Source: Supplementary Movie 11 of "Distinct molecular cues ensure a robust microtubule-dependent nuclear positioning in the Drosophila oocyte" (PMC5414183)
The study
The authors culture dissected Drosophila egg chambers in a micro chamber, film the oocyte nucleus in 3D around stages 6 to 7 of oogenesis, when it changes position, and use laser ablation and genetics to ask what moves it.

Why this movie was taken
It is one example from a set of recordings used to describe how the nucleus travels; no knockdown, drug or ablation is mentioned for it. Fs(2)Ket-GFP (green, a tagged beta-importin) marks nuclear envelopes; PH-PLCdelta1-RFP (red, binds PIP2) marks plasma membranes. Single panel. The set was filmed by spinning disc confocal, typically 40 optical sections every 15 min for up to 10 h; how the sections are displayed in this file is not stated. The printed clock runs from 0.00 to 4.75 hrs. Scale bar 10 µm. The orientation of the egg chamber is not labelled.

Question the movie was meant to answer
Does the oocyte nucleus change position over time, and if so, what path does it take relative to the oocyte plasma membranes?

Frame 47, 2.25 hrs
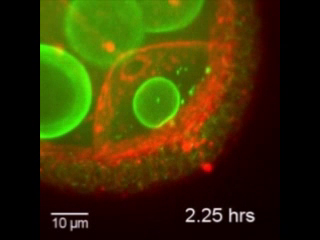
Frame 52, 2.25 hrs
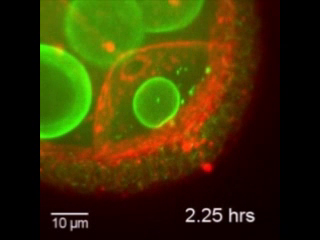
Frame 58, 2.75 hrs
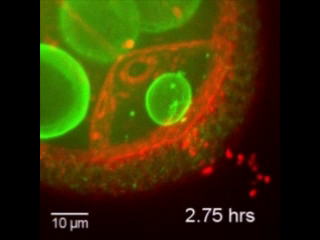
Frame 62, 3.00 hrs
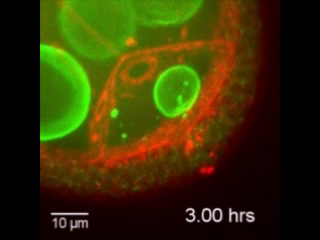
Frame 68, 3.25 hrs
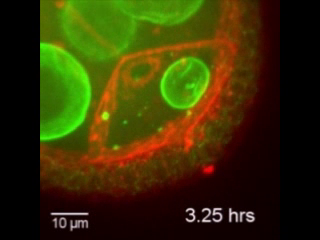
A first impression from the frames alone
Ket-GFP bodies switch from the destination side to the vacated side as the run begins. Through 2.25-2.50 hrs nearly all loose bodies lie between the nucleus and its future destination. At 2.75 hrs few remain ahead and material overlies the nucleus; by 3.00 hrs none is obvious ahead and several, including a large one, occupy the vacated end. 'Left behind' does not fully explain this, because the bodies began in front. Inference: the wide nucleus may displace cytoplasm like a loose piston, with backflow carrying bodies past it, or it may overtake them. Transport on a reoriented microtubule array, or disappearance in front and new arrival behind, are alternatives.

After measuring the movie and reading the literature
More bodies lie behind the nucleus after moving
In one fly oocyte, and with a weaker repeat in a second, small importin-labelled bodies are mostly ahead of the nucleus before it moves and mostly behind it afterwards; much of this follows from the nucleus filling the space ahead, and whether the same bodies pass it is untested.

No body could be followed from still to still, depth is not shown and there is no flow tracer, so what moves the bodies is untested. What can be seen is where they are.

In this oocyte, green importin-labelled bodies are mostly ahead of the nucleus before its run (11 ahead, 1 behind at 2.00 h; 7 and 0 at 2.50 h) and mostly behind it soon after (2 and 2 at 2.75 h; 1 and 6 at 3.00 h). Three thresholds agree on the direction, but at the lowest one five faint spots are already behind at 2.50 h. The forward excess over free area is clear at 1.75 and 2.50 h, borderline at 2.00 h, and absent at 2.25 h and before 1.75 h. After 2.75 h the split is what area predicts: by 3.50 h only 3% of free area is ahead.

Much of the front loss is geometry. With the 2.50 h bodies frozen and only the nucleus moved, two of five stay ahead at 3.00 h and none at 3.25 h. But that model leaves them in the nuclear footprint, not behind. Spots do appear over the nucleus at 2.75 h, yet the brightest keeps its place relative to the nucleus, within about 2 um, through 3.75 h, while the nucleus advances 7.5 um. It is carried along, or is a fold, and so does not show overtaking.

The rear bodies have no proved source. A large one first appears near an earlier bump on the trailing envelope; single bodies leave the envelope in Movies 14 and 10. Frozen sets from 2.00 and 2.25 h already place one and two bodies far behind, so earlier presence or small depth changes also fit, as does transport on microtubules, whose density rises on that side.

The change repeats in the one other migrating movie that could be counted, Movie 10, again in step with free area. In Movie 6, where migration is blocked, bodies keep their side by eye, though that oocyte was ablated. Movie 12 has too few bodies.

The paper shows these stills in Fig. 3c; I found no mention of the bodies in the passages and supplements searched. Annulate lamellae are a plausible identity, untested here. I score it low: a real change in position, largely expected when a wide nucleus crosses a small cell. Rapid 3D imaging with a pore marker would tell passing from carriage and release.

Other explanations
(a) Piston backflow: untested, no tracer. Not needed to empty the front. A trip from the front to the far rear is about 19 um while the nucleus advances about 3 um from 2.50 to 3.00 h, which makes displacement flow alone unlikely for those bodies; about 10%.
(b) Transport on microtubules: Jupiter-GFP density rises on the vacated side in Fig. 1h-l; not testable at 15 min; about 20% for rear bodies.
(c) Rear bodies present before the run, brightening or entering the displayed depth: five faint rear spots at 2.50 h at threshold 6 speak for it; steady ring and nuclear area exclude only a gross shift; about 30%.
(d) Carriage with the nucleus: the overlying spot that keeps its place in the nuclear frame speaks for it; about 35% for the bodies seen over the nucleus.
(e) Dissolving in front and forming behind: not excluded, no direct evidence; 5-10%.
(f) Noise or blended frames: rejected, three thresholds agree on the direction.
Shares refer to different subsets of bodies and overlap.

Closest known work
Nearest opened: PMC5414183 (source, passages and Figs 1, 3): same movie in stills, and redistribution of microtubule density to the vacated side; left as new is only the count of Ket-GFP bodies ahead and behind. PMC10814754 (opened by passages): review with the same markers; retrieved passages do not treat such bodies. PMC4967450 (opened by passages): annulate lamellae in fly embryos, possible origin in oogenesis; different stage, no nuclear migration. PMC12934936 (opened by passages): pore components in ooplasm read as annulate lamellae; no movement relative to the nucleus. PMC6264906 (abstract only): starfish oocyte flow from cortical contraction. Hampoelz 2019 on nucleoporin condensates is recalled from memory, neither found nor tested.

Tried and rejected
Piston backflow as a needed cause of front loss: not needed, though not refuted. Rear bias as an enrichment: it matches free area. Gross focus shift: not supported. Overlying spots as proof of overtaking: withdrawn, since the brightest moves with the nucleus. 'Far-rear bodies must be a new arrival': withdrawn, since the 2.25 h and 2.00 h frozen sets and low-threshold counts put some there already. Large green bodies as centrosomes: in Movie 14 they are distinct from Asl-tdTomato. One script failed on syntax.

